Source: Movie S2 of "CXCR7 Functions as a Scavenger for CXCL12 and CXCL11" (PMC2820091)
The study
The authors ask what CXCR7, a receptor for the chemokines CXCL12 and CXCL11, does in cells. They use cultured cell lines, human umbilical vein, mouse heart valves and zebrafish embryos, and follow the receptor and its ligands.

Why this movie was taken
It looks at where CXCR7 is in a living zebrafish embryonic cell when its ligand is knocked down. One-cell embryos were injected with mRNA for CXCR7 tagged at its C-terminus with EGFP (global expression), and with morpholinos against both zebrafish CXCL12 genes (cxcl12a and cxcl12b). A companion movie shows a control-morpholino embryo. Spinning disk confocal, single panel, shown in grey: brighter means more CXCR7-EGFP. The caption says the receptor is at the plasma membrane (grey) and in intracellular vesicles; the blue dot is a mark added by the authors on a vesicle. The printed clock runs from 00:00 to 03:05, probably min:s (units not stated), about 3.3 s per frame if so. No scale bar is given.

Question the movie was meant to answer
Where is CXCR7-EGFP in the cell over time when CXCL12 is knocked down, and does its location change?

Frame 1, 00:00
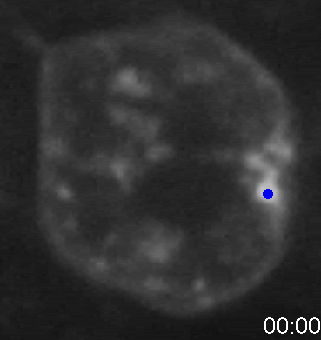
This embryonic cell is holding CXCR7-EGFP in two places at once, the plasma membrane and internal compartments, even though the embryo received morpholinos against both CXCL12 genes. The receptor traces a faint, continuous rim around the cell and also fills scattered spots and blurred patches inside. Its strongest signal is an irregular cluster just under one stretch of membrane, which includes the vesicle the authors marked. The large central area lacking receptor is probably the nucleus.

CXCR7 is an atypical chemokine receptor: in other cells it signals poorly through G proteins, recruits arrestin, and carries bound CXCL12 inward for lysosomal degradation, while receptor can return to the surface. In zebrafish, such uptake helps shape the CXCL12 distribution that guides migrating cells.

The experiment asks whether this traffic needs the ligand. If CXCL12 triggered all uptake, effective knockdown should leave CXCR7 mostly at the surface; constitutive cycling would keep vesicles supplied and moving. The internal pool here fits the second idea, but one frame cannot show endocytosis. Some of the signal could be newly made receptor in the secretory pathway, especially with expression from injected mRNA, and residual CXCL12 or another ligand such as CXCL11 could still drive uptake.

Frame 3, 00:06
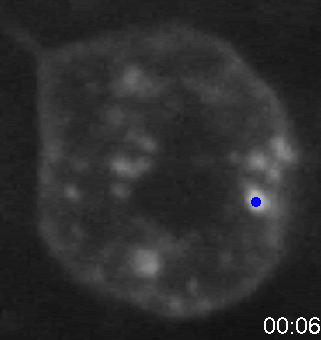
The marked CXCR7-EGFP vesicle is pulling away from the submembrane cluster and edging inward. At the start it was joined to its neighbours against the membrane. By about 3 s it is a separate round body, and by 6 s it has shifted by roughly a twentieth of the cell's width, partly inward and partly along the margin. The rim then shows only as a dimmer shoulder outside it, so the two are still very close and no clear strip of cytoplasm separates them. The rest of the cluster now resolves into several spots, so it was probably a group of crowded endosomes rather than one compartment, though a small focus change could also separate them.

Elsewhere, receptor-bearing compartments shift in different directions while the cell outline hardly moves, so this is internal movement rather than drift of the whole cell. Dynein pulling along microtubules could carry the marked vesicle inward, but so short a step could also be random jostling. Receptor-loaded vesicles are therefore mobile despite CXCL12 knockdown, but no vesicle has yet been seen budding from the membrane, so uptake itself remains unshown.

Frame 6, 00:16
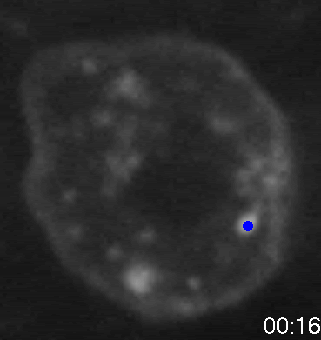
The marked CXCR7-EGFP vesicle moves in a stop-and-go way. It shifts slightly and returns to nearly the same place by 00:13, then covers about a tenth of the cell's width by 00:16, mostly parallel to the membrane. Its path is therefore not a steady inward one. The neighbouring cluster and the large compartment move much less during that last step, so cell drift cannot explain it. A faint tail points back toward the cluster, perhaps a membrane tubule or blur from fast movement. A pause followed by a run suggests a motor engaging a microtubule; if the cell is 15-20 µm wide, the speed would be roughly 0.5 µm/s, plausible for dynein or kinesin.

The cell is also reshaping. The corner beside its thin process rounds into a bulge, with a dent below it, probably through cortical actomyosin activity. Receptor remains along the rim and in vesicles. The cluster looks dimmer and more diffuse, but focus could contribute, so fusion with the membrane is not shown.

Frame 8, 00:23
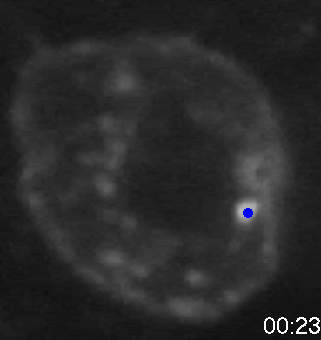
The marked CXCR7-EGFP vesicle has reversed, moving back toward the submembrane cluster by about a twentieth of the cell's width, mostly by 00:19, and then slowing. A small vesicle near the opposite cell margin shifts much less, so the reversal is mostly local. Late and early endosomes in other cells often carry dynein and kinesin together and switch direction, which could explain this; cytoplasmic flow or a tether to the cluster are alternatives. The vesicle stays strongly loaded with receptor, with no sign of fusing with the membrane.

The large receptor-rich compartment becomes elongated and dimmer at 00:19, and by 00:23 only weaker spots lie near its position. It may have divided or dispersed, but moving out of the thin confocal section would look the same. Other receptor compartments now form a loose row beside the presumed nucleus.

The bulge has pushed farther out and its dent has become shallower, so the cortex is still active. CXCR7 continues to occupy both membrane and vesicles despite the knockdown.

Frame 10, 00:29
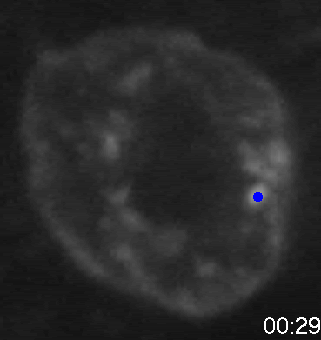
The marked CXCR7-EGFP vesicle holds nearly still until 00:26, then moves back to the edge of the submembrane cluster by 00:29. A small receptor vesicle near the neighbouring margin shifts the same way over this interval, so cell deformation or internal flow probably supplies part of the motion. A motor could add the rest, since the gap to the cluster narrows. The vesicle keeps its round outline and has not visibly fused; its dimming could be a small focus change.

The cluster breaks up into several spots, one against the membrane, which supports crowded endosomes. That spot could be arriving, leaving or docking. Another compartment beside the presumed nucleus is distinct only at 00:26, as expected if it crossed the confocal section.

The earlier bulge flattens and its dent disappears, while a new shallow bulge rises on the adjacent margin. Shifting cortical contraction and pressure probably drive this; blebs are common in early zebrafish cells. Receptor still occupies both membrane and vesicles.

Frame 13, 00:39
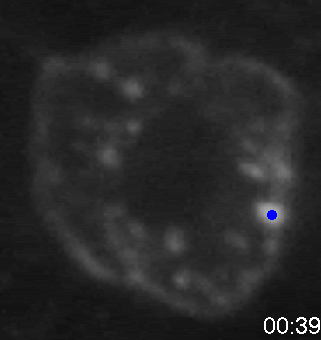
The marked CXCR7-EGFP vesicle touches the cluster at 00:33, then moves away along the cell margin and out to the membrane, where its signal meets the rim by 00:39. It covers about a tenth of the cell's width in those 6 s. The outer cluster spot moves the same way but only about half as far, and the inner cluster spot hardly moves, so local cortical deformation or flow can supply part of the motion but not all of it. A motor could drive the rest, or the vesicle may simply be freer to move than its neighbours. It stays compact and receptor-rich, and no receptor spreads into the adjacent membrane: this is close apposition, perhaps docking, but not visible fusion. Its brightening accompanies sharper vesicles elsewhere, so better focus is a likelier cause than receptor loading.

The elongated compartment near the thin process becomes rounder, while another vesicle beside the presumed nucleus is distinct only at 00:33 and 00:36, probably crossing the section.

The shallow bulge becomes a dome bounded by a notch, and the neighbouring shoulder expands outward. Receptor lines both, so the deforming surface keeps its CXCR7 pool despite the knockdown.

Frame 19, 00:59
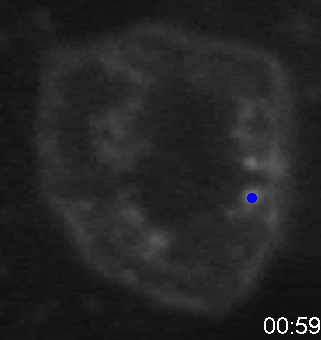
The marked CXCR7-EGFP vesicle leaves the membrane after resting against it for more than 10 s, and about half of its signal disappears as it goes. The departure falls between 00:56 and 00:59. The vesicle shifts by about a fifteenth of the cell's width, but neighbouring compartments shift with it along the margin, so only the inward part, roughly a twenty-fifth of the width, is its own; that part opens a narrow strip between it and the rim. This favours temporary tethering followed by release, with dynein or local flow possibly drawing it inward.

The loss of signal has several possible readings. Other compartments had already blurred at 00:56 while this vesicle was still at full brightness, so a shared focus change does not explain it well. The vesicle may have slipped out of the confocal section on its own, shed a piece, or released some receptor in a brief fusion, or a dimmer neighbour may carry the mark from here on. The adjacent rim gains no visible receptor, but receptor spreading through the membrane could be diluted within one frame. A brief appearance of extra vesicles at 00:42 does suggest a change of plane.

The dome flattens and its notch disappears, consistent with cortical actomyosin retracting a bleb-like bulge. CXCR7 still occupies both membrane and internal compartments.

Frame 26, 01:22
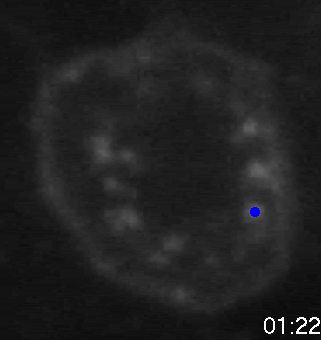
The marked CXCR7-EGFP vesicle meets a second receptor-bearing compartment, in what may be endosome fusion. The neighbour lies just beside it at 01:02, the two form one elongated signal at 01:06, and by 01:12 only a single compact body remains, roughly where they met. That body carries at least as much signal as the pair did, which fits merging or overlap better than one vesicle leaving the confocal section. Endosomes in other cells commonly fuse this way through tethering factors and SNAREs. Identity is less certain after the encounter.

The body then stays inside the rim and moves little. The two brighter compartments above it shift the same way, so part of the movement is shared cytoplasmic or whole-cell displacement. Receptor patches near the presumed nucleus separate into distinct vesicles again from 01:02, so their earlier blurring was probably focus. The marked body, however, does not regain the brightness it had against the membrane, so its own dimming needs another reason: a position off the focal plane, lost receptor, or a change of identity.

A new, faint bulge rises at the cell's top while its lower flank rounds outward, suggesting continuing cortical activity. CXCR7 still occupies membrane and vesicles, with no visible shift to the surface under CXCL12 knockdown.

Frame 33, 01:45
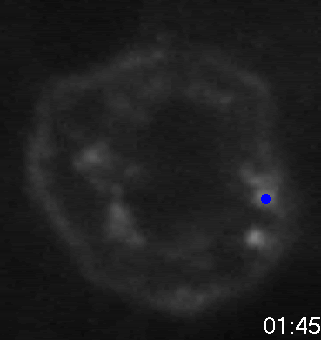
The marked CXCR7-EGFP vesicle fades, then brightens as it returns to the membrane region beside another receptor-rich compartment. It stays nearly still and becomes its dimmest by 01:29-01:32, when a small, round, receptor-poor pocket lies between it and the rim, perhaps a vacuole or macropinosome with the vesicle on its wall; the pocket is lost by 01:35. The vesicle then shifts along and outward by about a fifteenth of the cell's width, mostly by 01:42, and roughly doubles in signal while the compartment above does not. It may have come back into the section or gained receptor by fusion, or a different vesicle may now carry the mark. By 01:45 its signal runs into the irregular compartment beside it. The adjacent margin flattens slightly inward, so cortical movement closes part of the gap, and a motor or flow could supply the rest. Tethering, early endosome fusion and overlap are all possible. The rim gains no receptor, so exocytosis is still not shown.

Below it, a faint vesicle seen from 01:29 becomes bright and compact. Its smaller neighbour, present from 01:35 to 01:42, is gone by 01:45: merger or exit from the section. Beside the presumed nucleus, separate spots give way to two larger patches. The cell becomes more angular, while CXCR7 remains in both pools.

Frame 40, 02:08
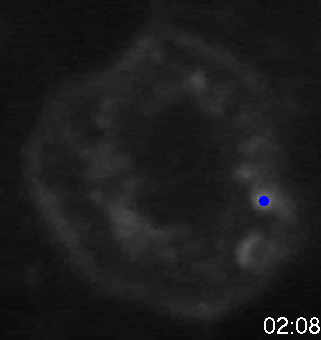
The marked CXCR7-EGFP vesicle stays near the membrane and for a time is drawn out until its signal joins the rim. It dips toward the compartment below at 01:52-01:55, when the group resolves into several spots, and returns by 01:59. From 01:59 to 02:05 its signal stretches outward into the rim, and the rim just below is brighter than the rim across the cell, most clearly at 02:02. A tubule, a brief membrane fusion or a second vesicle wedged against the cortex could all look like this. A compact, bright body remains at 02:08, so the vesicle did not empty. The compartment above is a distinct spot again by 01:55, so the contact at 01:45 was probably temporary or overlap, not fusion.

The lower compartment reorganizes more. It broadens at 01:52, and by 01:59 only a small spot and diffuse signal remain around a receptor-poor pocket; a patch reappears deeper along the margin by 02:02 and becomes a crescent around a receptor-poor center at 02:08. This could be a large endosome or macropinosome carrying CXCR7 in its limiting membrane, but a curved tubule, vesicle cluster or membrane fold would look similar, and its continuity with the earlier compartment is uncertain.

The cell's top extends into a peak and the margin beside the marked vesicle moves outward, so cortical reshaping probably shifts nearby compartments too. CXCR7 still occupies both pools despite the knockdown.

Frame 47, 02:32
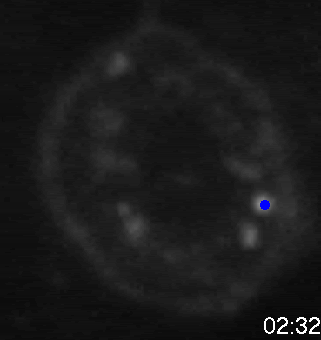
The marked CXCR7-EGFP vesicle makes an excursion along the margin and comes back. From 02:12 to 02:22 it travels away from the compartment below it by about an eighth of the cell's width, and by 02:32 it has retraced most of that path. The lower compartment stays nearly in place, so cell drift cannot explain it; opposing motors or a reversing local flow could. Its signal lengthens along the margin at 02:12, points outward at 02:15, swings to a different angle by 02:18 and is nearly round by 02:28. Vesicles pulled by dynein and kinesin together can elongate before they reverse (reconstituted vesicles, PMC10662051), but a tubulating endosome or two vesicles turning around each other would look similar. The rim gains no receptor, so delivery to the surface remains unsupported.

The crescent below is a compact spot by 02:12, so a tubule or cluster caught obliquely is at least as likely as a macropinosome. The compartment above the marked vesicle changes from a spot into a curved strip.

Receptor vesicles around the presumed nucleus sharpen together from 02:12 to 02:18, then many fade, so focus probably contributes. A bright compartment appears beneath the upper membrane by 02:28. The cell's indented upper flank rounds outward, but CXCR7 keeps both pools despite the knockdown.

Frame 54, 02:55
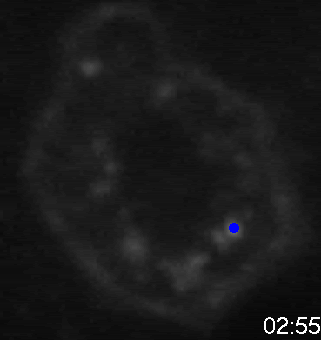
The marked CXCR7-EGFP vesicle runs along the margin into the receptor compartment below it, and the two then stay paired. It covers about a sixth of the cell's width by 02:38, a pace again compatible with a microtubule motor, while the receptor compartment across the cell barely moves. It passes to the far side of its partner on the way. Two lobes persist through 02:51, and by 02:55 the vesicle has pivoted part of the way back around the partner. Tethered or docked endosomes explain this better than completed fusion, though brief exchange or simple overlap remains possible.

Deeper in the cytoplasm, a compartment distinct from 02:45 lengthens and spreads into an irregular patch pointing toward the pair, by clustering, tubulation or a focal shift.

The cell also pushes out its surface. A small shoulder beside the peak appears at 02:38 and becomes a large, rounded protrusion between 02:45 and 02:48, narrower at its base by 02:55. Its receptor-lined surface and vesicle-poor interior suggest a bleb, driven by cortical pressure; a bright compartment stays at its base. CXCR7 still occupies membrane and endosome-like compartments despite CXCL12 knockdown, with no visible delivery to the rim.

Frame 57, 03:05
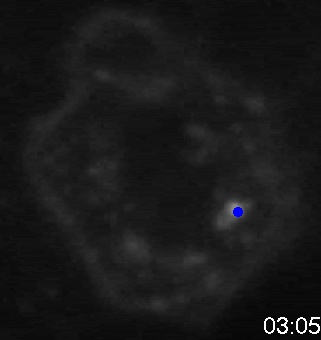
The marked CXCR7-EGFP vesicle and its partner now move the same way together, which supports a physical link and makes simple overlap less likely. The vesicle shifts along the margin by about a tenth of the cell's width and the partner by about two-thirds as much, mostly by 02:58, while the compartment across the cell stays put. The gap between them widens slightly before they form one elongated, brighter body by 03:01 and a shorter one by 03:05. Tethered endosomes beginning to fuse could do this, but two lobes remain discernible, so mixing is unproven.

The irregular patch behind them shrinks to a smaller spot, by fission or focal change. The protrusion persists with a more indented neck, while receptor-bearing compartments lie across its base, perhaps held back by the old cortex, as in blebs elsewhere.

Over three minutes, CXCR7 keeps both a surface and a mobile internal pool despite CXCL12 knockdown. This fits ligand-independent cycling, but uptake and recycling were not seen directly; knockdown efficiency and the control comparison remain essential.

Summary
This embryonic cell keeps CXCR7-EGFP both in its plasma membrane and in mobile, probably endosomal compartments for three minutes, despite morpholinos against both CXCL12 genes. In other cells CXCR7 cycles between surface and endosomes, even without added ligand (PMC12673113), and carries CXCL12 to degradation; here the internal pool persists with ligand reduced, although secretory cargo may contribute. The marked vesicle starts in a crowded submembrane cluster (00:00), separates by 00:06, and then alternates pauses, short runs and reversals (00:13-00:29), as expected if motors, tethers and cytoplasmic flow act on it together. It rests against the membrane from about 00:39 and retreats by 00:59 at about half its signal, stays dim until it brightens beside the membrane at 01:42, and stretches into the rim at 01:59-02:05 without emptying. It meets other compartments at 01:06 and 01:45, travels along the margin and back (02:12-02:32), then runs into a partner by 02:38 and moves with it through 03:05. Meanwhile the cortex raises and flattens bulges, then a large, probably bleb-like protrusion from 02:45. Both pools dim steadily to about half, as bleaching would do.

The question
CXCR7-EGFP is at the plasma membrane and in intracellular vesicles throughout, and its overall distribution does not visibly shift to either pool: the rim stays about twice as bright as the typical interior while both fade. Individual vesicles do change place: compare the marked one at 00:00, 00:23, 00:59 and 03:05. The movie answers the location question clearly for this one cell, in one optical section, over three minutes. The companion control-morpholino cell also keeps both pools, with a similar rim-to-interior ratio, and its marked vesicle lies at the membrane for most of the first 01:42 and inside from about 02:02. So no obvious dependence on CXCL12 appears, but this compares one cell with one cell. No vesicle was clearly seen forming from or fusing with the membrane, residual CXCL12 or CXCL11 is possible, and the receptor is overexpressed. More cells and a knockdown check are needed.

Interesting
1. The marked vesicle leaves the membrane with about half its signal gone (00:56-00:59) and stays dim while other compartments sharpen again. The drop is clear; its cause is not. It could be partial fusion, fission, movement out of the section or a change of identity. Fast volume imaging with a membrane marker, plus pH-sensitive CXCR7 to detect fusion, would test it.

2. The marked vesicle and its partner stay together from about 02:38 to 03:05, suggesting endosome tethering or early fusion. I am moderately sure they are linked, but not that they mix. Two-colour photoconverted receptor and fast volume imaging would show content exchange.

3. The late protrusion has a receptor-lined surface, and compartments lie across its base (03:05). I am fairly sure it is bleb-like, but less sure that old cortex holds the vesicles back. Lifeact and membrane markers, with myosin inhibition by blebbistatin, would test this; comparing control and knockdown embryos would show whether CXCL12 affects it.

